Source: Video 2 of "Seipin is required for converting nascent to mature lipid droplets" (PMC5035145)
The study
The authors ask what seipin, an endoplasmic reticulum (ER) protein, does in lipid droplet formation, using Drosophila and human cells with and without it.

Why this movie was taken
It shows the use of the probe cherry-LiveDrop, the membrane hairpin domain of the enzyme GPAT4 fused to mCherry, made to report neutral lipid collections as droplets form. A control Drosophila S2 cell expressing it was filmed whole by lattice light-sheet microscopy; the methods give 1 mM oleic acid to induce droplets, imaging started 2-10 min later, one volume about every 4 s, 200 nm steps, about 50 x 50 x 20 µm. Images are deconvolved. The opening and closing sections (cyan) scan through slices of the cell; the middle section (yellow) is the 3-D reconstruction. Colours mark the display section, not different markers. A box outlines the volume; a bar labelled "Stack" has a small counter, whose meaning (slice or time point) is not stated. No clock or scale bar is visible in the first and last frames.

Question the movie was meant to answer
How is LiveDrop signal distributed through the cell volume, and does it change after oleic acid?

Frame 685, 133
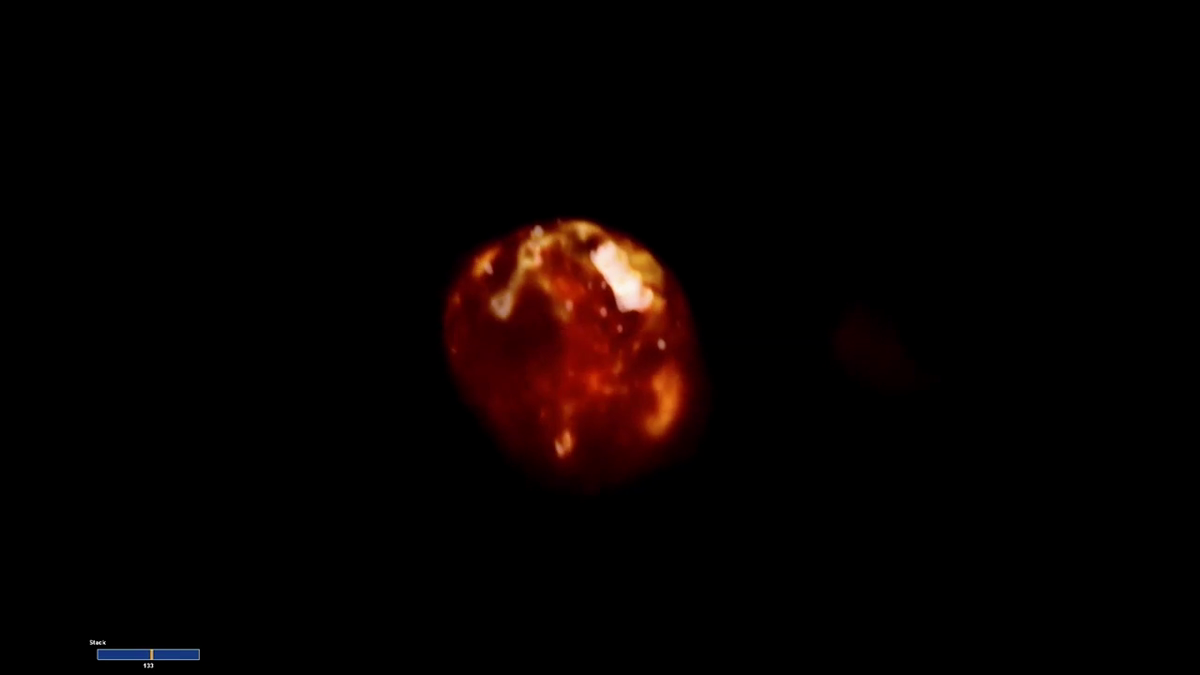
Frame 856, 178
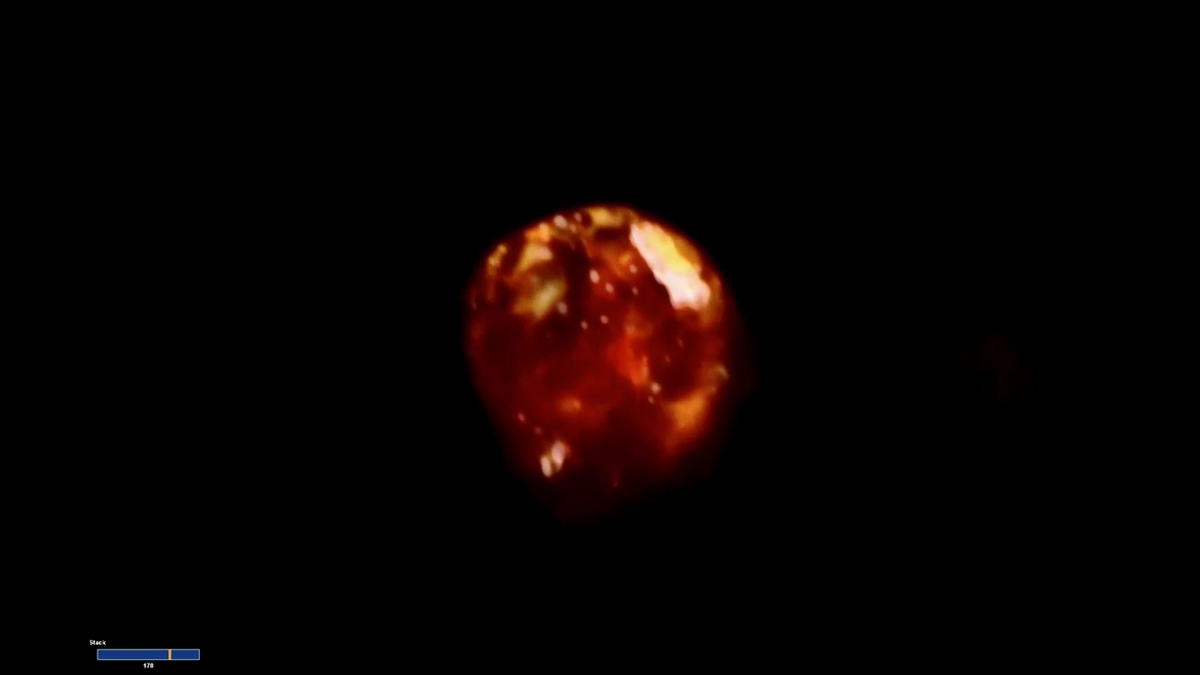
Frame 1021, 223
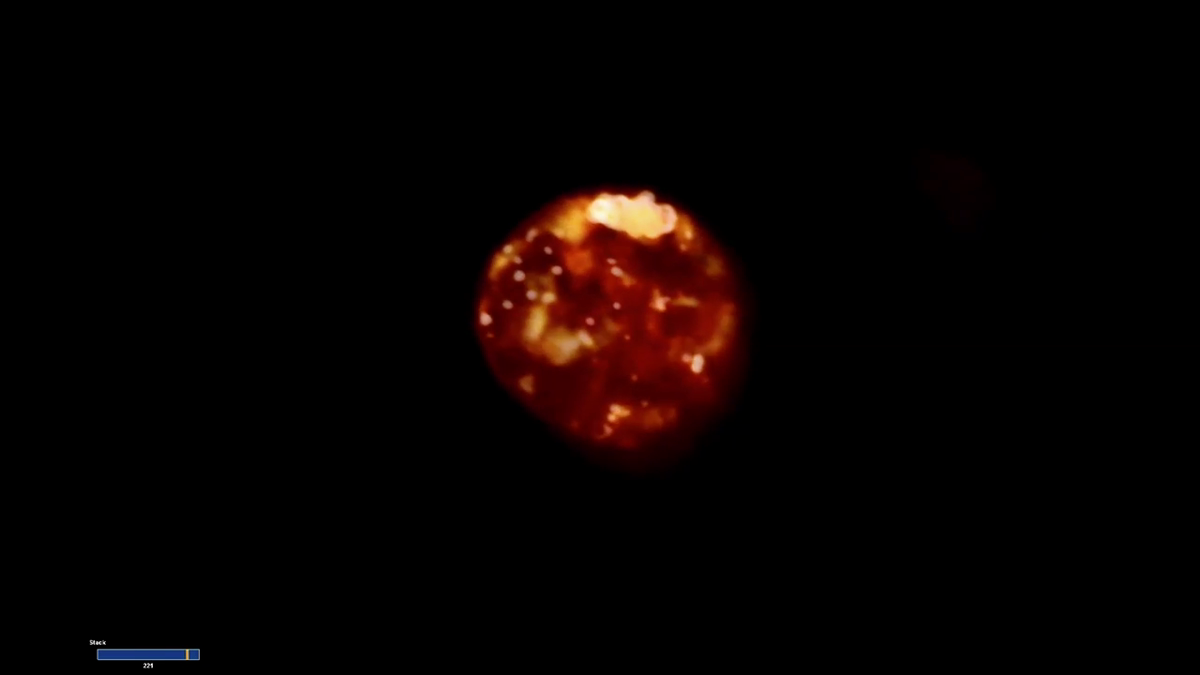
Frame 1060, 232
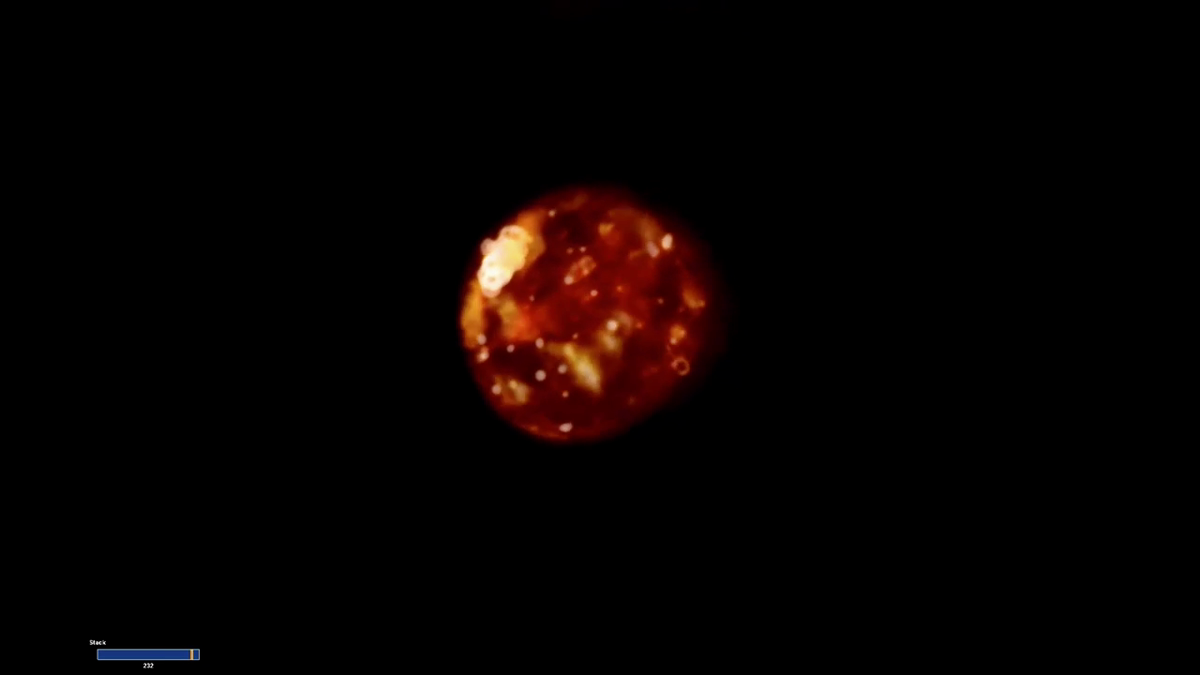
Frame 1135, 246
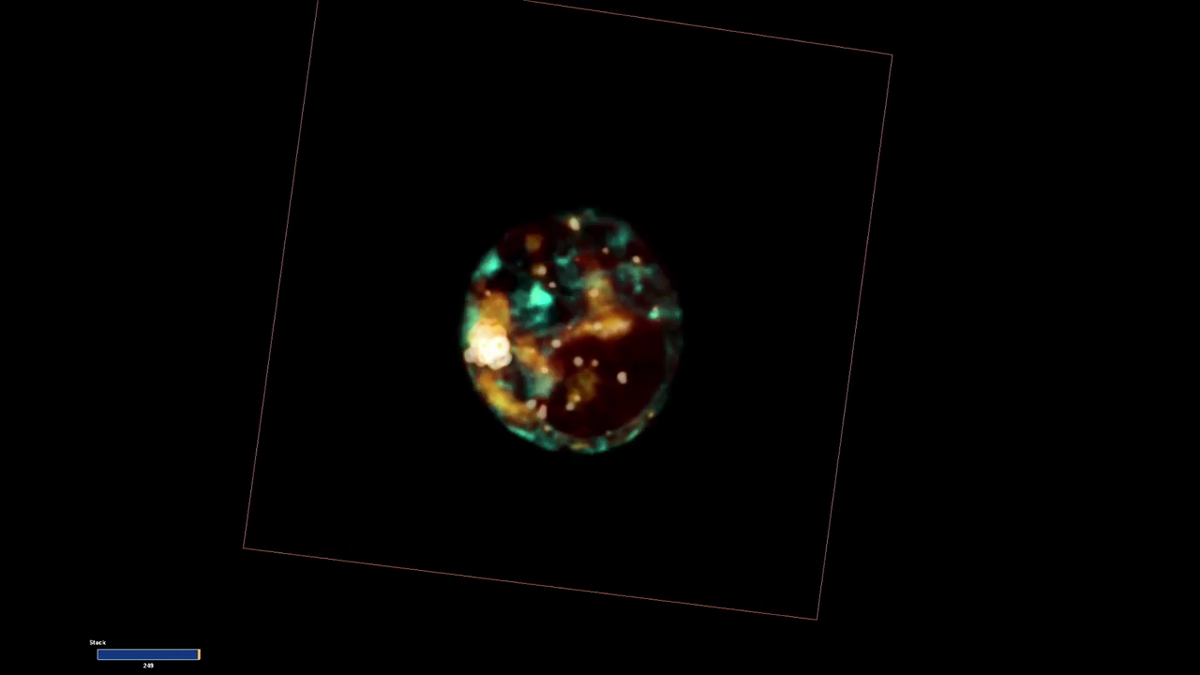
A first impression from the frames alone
Many new sites form while large, older-looking bodies are already present. Seen: the large lobed body and the far-margin ring group are bright from counter 0 and persist. Meanwhile roughly twenty-five small, separate LiveDrop spots become visible elsewhere. No fragments are seen leaving the large body, and the new spots do not visibly merge with it. Known: growing established droplets and forming new ones can compete for neutral lipid. Inference: if the old bodies are droplets, this seipin-containing cell starts many new ER sites instead of sending all lipid to existing ones. Local synthesis or seipin-held sites could then set the pattern. One cell without a lipid stain cannot establish this.

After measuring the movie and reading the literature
New fat droplets form beside older ones
In one fly cell given fatty acid, small bright spots rose from about ten or fewer to about forty while two older bright bodies stayed in place, a rise that the source paper already shows and counts for what appears to be the same cell.

Three tests this claim would need cannot be run here: a lipid stain on the old bodies, a pulse label to see which droplets receive new lipid, and 3-D tracking in the raw volumes. What remains is a count in one cell.

That Drosophila cell held two LiveDrop-bright bodies when the movie began: a large lobed one and a small one that later resolves into rings. Both persist. Round spots outside the large body number 5-11 per frame early in the 3-D section and 33-46 late. The camera moves and zooms, so I compared equal projected cell areas: 24 spots at frame 688 and 40 at frame 1048. The slice scans agree, with 1.5 detections per slice at the first counter value and 3.6 at the last. The end scan is sampled more finely and its peak saturation is higher, so the exact factor is uncertain, but the direction is clear.

The first reader saw no fragments leaving the large body. That is too strong. Of 89 long tracks, 77 begin more than 20 px away, which speaks against shedding as the main source. But 7 begin within 10 px, more than a uniform scatter gives, 4 move outward, and tracking is fragmentary. One spot overlaps the body and separates in projection.

Video 1 repeats the pattern in a control cell: LiveDrop spots rise from 12 to 36 and BODIPY-positive ones from 9 to 20 beside a persistent old cluster. Video 5's control agrees by eye. Video 3's control appears to be the same cell as here. So the pattern is seen in three control cells, two of them counted.

The best explanation is ordinary: oleic acid starts new droplets while older ones remain. That the old bodies here are droplets is inferred from shape. The suggestion that seipin-held sites set the pattern is not supported. In the one knockdown cell counted, spots rise from 15 to a peak of 95, then 74, beside persistent bodies; the paper assigns seipin to the later growth of nascent droplets. Whether new lipid avoids old droplets is untested: old bodies are saturated and could not be followed.

The source already reports this. Figure 2-figure supplement 1B shows apparently the same cell, with both old bodies, and plots objects rising from about 3 to 35. Figure 5-figure supplement 1 names pre-existing larger droplets along with nascent ones. The nearest later paper I opened measures competition between seipin-bearing and seipin-depleted droplets, not old against new. No new observation is left; only the lipid-sharing question stays open. Low interest.

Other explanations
1) Pieces shed by the large body. For: near-edge starts are 7 of 89 against 2.4% expected, 4 outward tracks, one projected separation. Against: 77 of 89 tracks start more than 20 px away. As main source about 5%; a few spots cannot be excluded. 2) Spots already present but missed through angle, zoom or display. For: the view moves, end scan is denser, display is not identical. Against: 1.5 to 3.6 detections per slice, 24 to 40 at equal projected cell area, and the paper's fixed-view plot. About 4%. 3) Condensed ER probe instead of droplets. For: no lipid stain in this cell. Against: spots gain BODIPY in Video 1 control and depend on TG synthesis in the paper. About 3%. 4) Separate question: the large body is an ER or probe aggregate. For: no stain, saturation, broad bright ER patches at counter 0. Against: lobes, rings, dark centre and a BODIPY-positive cluster in another cell. About 20%; this would remove the competition argument but not the new spots.

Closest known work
PMC5035145 (source, opened; passages and figures): same observation, apparently same cell, with a count; does not measure how lipid is divided. Nothing in the observation is left as new. PMC7857593 (opened, passage): nearest on competition; in a continuous ER, seipin-bearing droplets grow at the expense of seipin-depleted ones. It compares existing droplets, not old with new. PMC9935593 (opened, passages): review of seipin in droplet nucleation and later growth. PMC4262433 (opened, passages): oleate raises droplet number 4-5 fold in trypanosomes; no tracking of old against new. PMC5457427 (not opened, search abstract): LDAH moves to newly formed droplets on oleic acid loading. PMC6063926 (not opened, search abstract): new droplets form at defined ER domains.

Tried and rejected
Big-body area in the main movie and in Video 3 (area 743-5,549 px with no trend usable because of rotation, cropping and saturation). Video 3 control round spots rise from 3 to 16, but it appears to be the same cell, so it is not counted as a repeat. Old droplets in Video 1 could not be followed: tracks swapped and red saturates. Reading the stack-bar position failed after about frame 760. Explaining the 3,714 px saturation value as blended slices, as I first wrote, was not tested and is withdrawn. Tests that could not be run: lipid stain in this cell, two-colour lipid pulse, 3-D tracking of the raw volumes. Searches gave no old-against-new measurement; absence from these searches is weak evidence.

